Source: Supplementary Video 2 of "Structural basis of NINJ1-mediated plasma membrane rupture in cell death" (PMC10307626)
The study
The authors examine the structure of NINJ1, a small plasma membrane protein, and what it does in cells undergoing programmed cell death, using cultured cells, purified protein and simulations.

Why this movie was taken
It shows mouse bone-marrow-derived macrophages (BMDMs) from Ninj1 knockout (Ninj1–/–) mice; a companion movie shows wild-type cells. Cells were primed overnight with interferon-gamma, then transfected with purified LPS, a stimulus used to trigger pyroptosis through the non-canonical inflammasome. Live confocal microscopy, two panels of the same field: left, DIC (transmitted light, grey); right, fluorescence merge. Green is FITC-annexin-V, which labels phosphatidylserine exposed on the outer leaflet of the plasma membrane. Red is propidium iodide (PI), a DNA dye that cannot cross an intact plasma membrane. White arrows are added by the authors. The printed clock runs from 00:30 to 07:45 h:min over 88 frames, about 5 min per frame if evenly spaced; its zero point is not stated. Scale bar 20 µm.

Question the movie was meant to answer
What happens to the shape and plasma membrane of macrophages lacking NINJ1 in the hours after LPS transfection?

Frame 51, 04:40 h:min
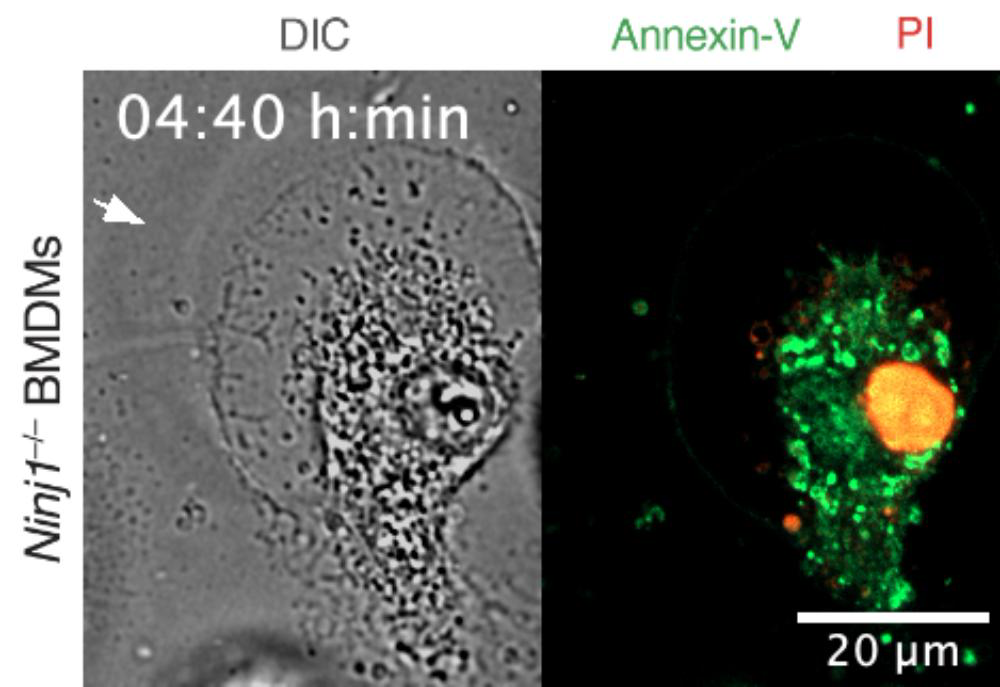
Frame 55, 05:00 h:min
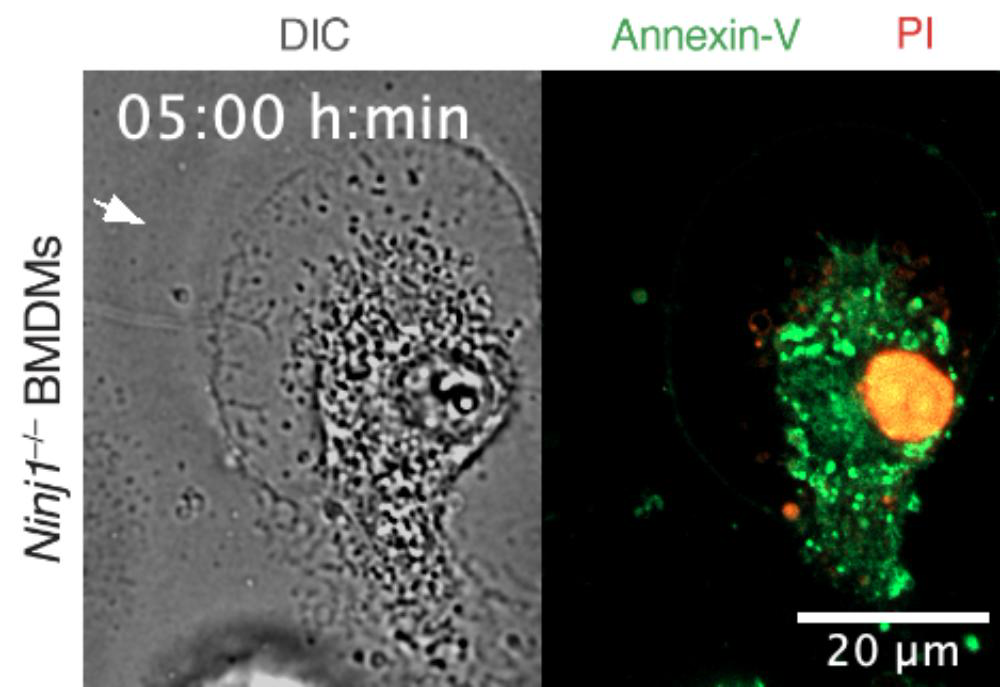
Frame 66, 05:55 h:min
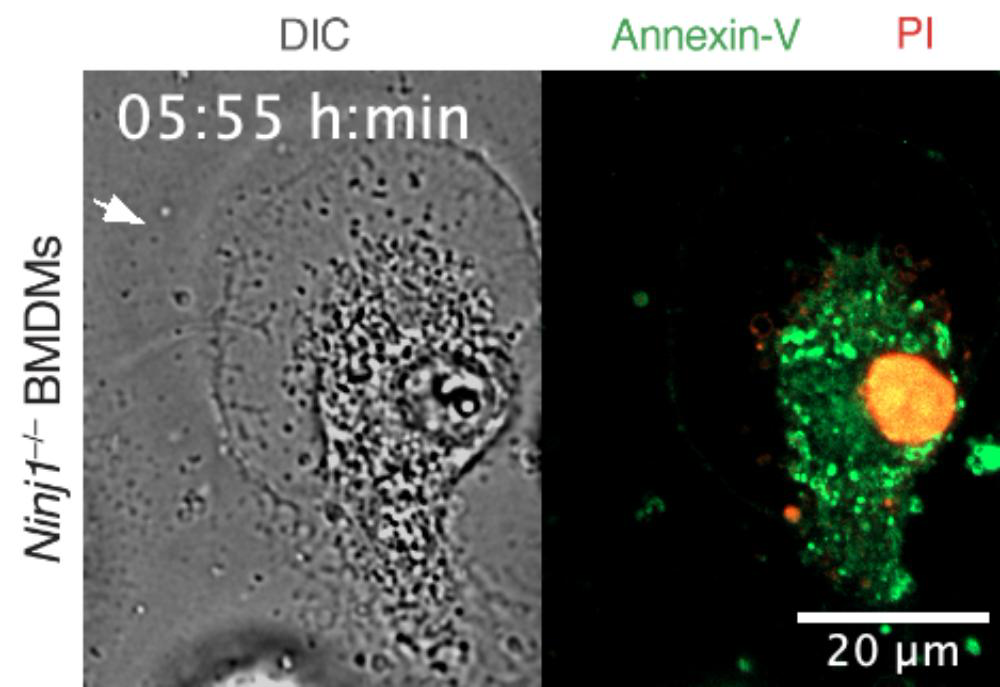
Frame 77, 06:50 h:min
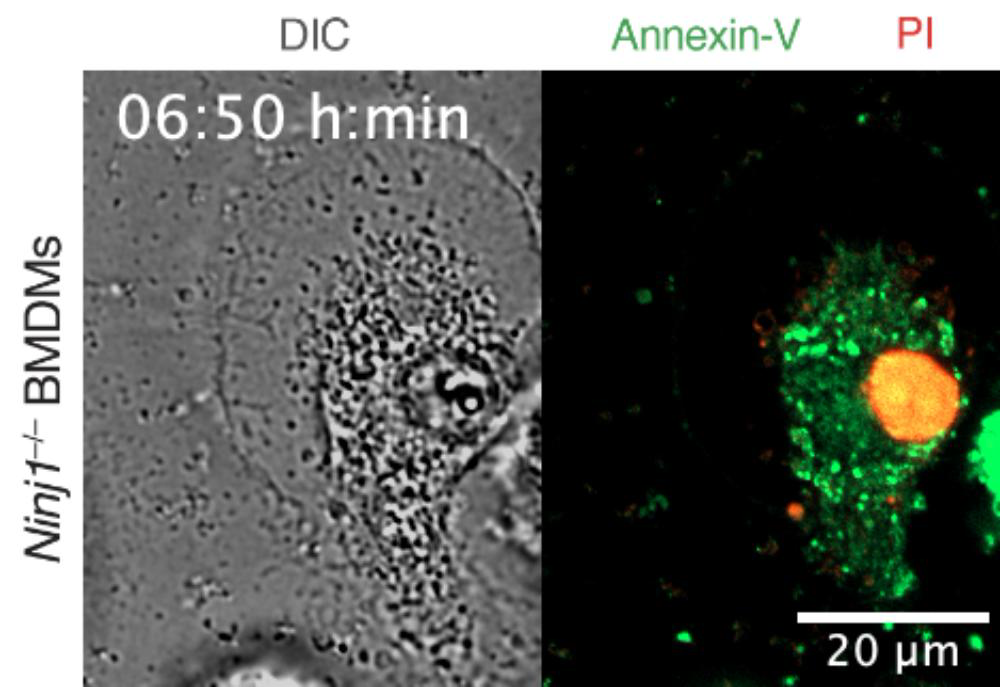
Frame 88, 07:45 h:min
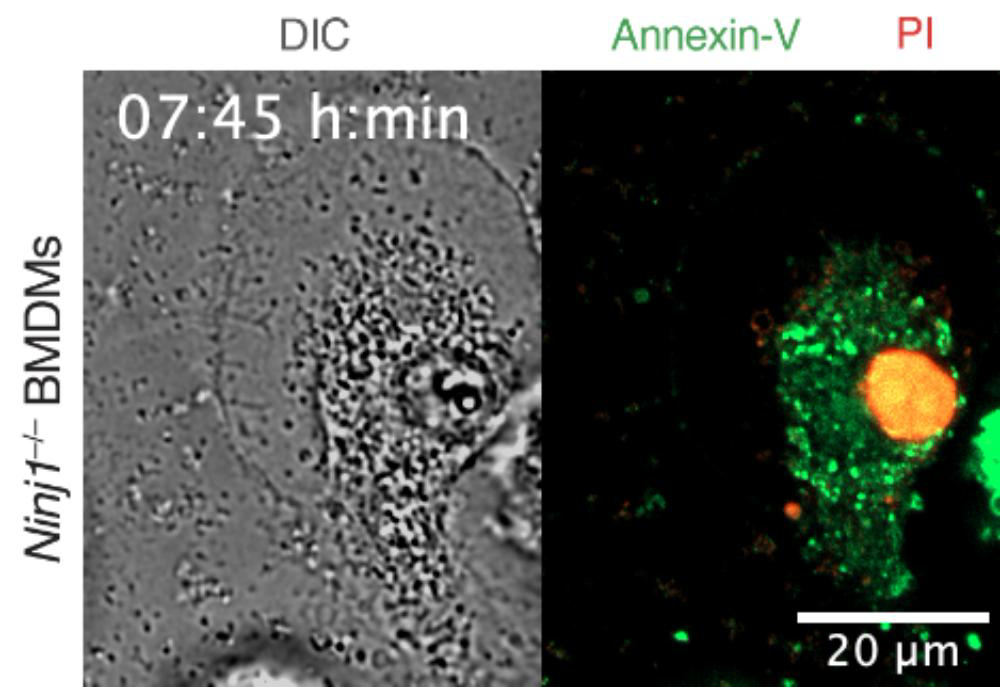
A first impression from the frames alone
A second Ninj1–/– cell may lose its smooth dome and fill with annexin-V within about 15 minutes. Seen: at 06:05–06:15 (frames 68–70) the neighbour is smooth and domed, with annexin-V on its edge and inner patches around dark round holes. By 06:30 (frame 73) its visible part is solidly labelled and granular, and it stays that way to the end. The central macrophage needed about three hours to fill only its juxtanuclear region. Inference: within this genotype, internal labelling can be fast. That weakens the idea that slow filling is a signature of missing NINJ1, and it could mean late, NINJ1-independent membrane failure. The cell is cut off by the field edge, its onset is unknown (it may have been dying since 05:20), and flattening into the focal plane is an alternative.

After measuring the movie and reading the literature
A neighbouring dying cell abruptly flattens and brightens
At the edge of a movie of dying macrophages lacking the protein NINJ1, one further cell, already coated with a death marker, loses its rounded shape and brightens inside its outline within about five minutes, but only a sliver of it is visible and the main cell in the same movie labels most of its interior equally fast, so the event does not show that its membrane ruptured.

What cannot be tested comes first. This is one cell (1 of 1), a sliver 3-5 um wide. Its PI entry, height, mode of death and loss of large proteins are out of view, so rupture cannot be shown.

The event itself is real. The cell enters at frames 67-68 with a smooth, bright DIC rim and annexin-V on its edge and in inner patches. Between frames 71 and 72, one 5-minute step, the dome gives way to granular texture. Annexin in its core goes from 155 to 238 while the rim does not rise, and the core stays high to the end. It was already settling before the event; from frame 76 its texture is nearly static (correlation 0.98-0.99), while the background and central cell hold steady throughout. Focus and stage shift do not explain this.

What it means is less clear. The cell was already dying or dead: annexin-positive vesicles sit at its position from frame 59, about an hour earlier. New entry of annexin would brighten the core, but so would a tall labelled cell slumping into a thin confocal slice. The display saturates, so size of change cannot decide.

The part of the inference that holds is that internal labelling can be fast without NINJ1, and the central cell shows it better. Over its whole non-nuclear body it reaches 10/50/90% at frames 15/16/19, with its PI rise at frame 16 and its balloon still inflated. The three-hour filling describes one patch (frames 16/28/49). Against my reading, 20% of this cell's pixels half-fill later than frame 28, against 7% in the wild-type cell, which reaches 10/50/90% at frames 19/21/23. With one cell per genotype, no genotype difference can be claimed either way.

The part that fails is NINJ1-independent rupture as the cause. Fast labelling without collapse is visible in Extended Data Fig. 1f, PI uptake after LPS does not need NINJ1, and GSDMD pores are wide; annexin-V passing through them is my inference. Extended Data Fig. 3b counts the other way: apoptotic Ninj1-/- macrophages still release roughly 25% LDH, so NINJ1-independent lysis exists in another death mode.

The nearest paper opened, PMC6294780, used the same stains and could not separate inner from outer phosphatidylserine. What is new is one partly seen cell. I put delayed rupture at about 7%. The uncropped field would settle it.

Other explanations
1. Flattening or rotation only, no new permeability. For: outline grows as the dome is lost; patches were already bright at frame 70. Against: core rises by at least half in one frame while the rim does not; the cell then freezes. About 35%, overlapping the best explanation.
2. NINJ1-independent rupture of a sealed balloon. For: abrupt dome loss and core rise in a knockout. Against: no sealed inflating balloon seen beforehand; LDH release after LPS is near zero in this genotype, though a population mean at 5 h cannot exclude a rare lysing cell. About 8%.
3. Apoptosis with late permeabilisation or lysis. For: annexin-positive vesicles about an hour earlier; Extended Data Fig. 3b shows Ninj1-/- BMDMs still release roughly 25% LDH in TNF+SM apoptosis, so NINJ1-independent lysis does exist there. Against: other stimulus, 16 h; pyroptotic blebs or debris look alike; no caspase or nuclear readout. About 25%.
4. Debris or a dead cell drifting in. For: it enters from outside at 67-68. Against: it keeps its position while its texture changes. About 10%.
5. Focus jump, stage shift or splice as sole cause: <3%. Rivals overlap.

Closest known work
Nearest: PMC6294780 (opened, passages). Same: annexin-V-FITC and PI in pyroptotic BMDMs, labelling within minutes of PI (9-12 min before it with LeTx, 3 min with FlaTox); the authors state they could not separate inner from outer phosphatidylserine. Differs: no NINJ1 knockout in the passages read, other inflammasomes, 18 and 21 whole cells. Left as new: only that one partly visible Ninj1-/- cell changes this way.
PMC10987646 (opened, passages): pyroptotic PI uptake comparable with or without NINJ1, attributed to 22-nm GSDMD pores; ferroptotic Ninj1-/- BMDMs keep balloons. No annexin kinetics in the passages.
PMC10657445 (opened, passages): in secondary necrosis NINJ1 loss lowers LDH release but not Sytox Green uptake, in MEFs.
PMC9754625 (opened, passages): NINJ1 KO ballooning; no annexin time course found.
PMC8547626 (opened): dextran release from Ninj1-/- iBMDMs over 20 h; legend and methods only. PMC11913443 (opened): no keyword match.

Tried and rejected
Focus jump, stage jitter and repeated frames. My own errors: edge widths in a check were clipped by the crop; the narrow window in a check understated the core rise and overstated the later dimming; the first wild-type nuclear box was misplaced (redone in 13); the central-cell mask in a check was chosen from frame 24 and favoured early-labelled pixels, so a check repeats it from the maximum projection with much the same medians but shows a slow tail. PI in the sliver: a first count included the central nucleus; repeated clear of it, essentially none, uninformative because no nucleus is in view. Dark-hole share falls only modestly in the unclipped outline (0.30-0.37 to 0.20-0.31), so hole loss alone does not prove filling. Earlier refractile shapes at the edge (frames 27-38, 46-54) cannot be assigned to this cell.

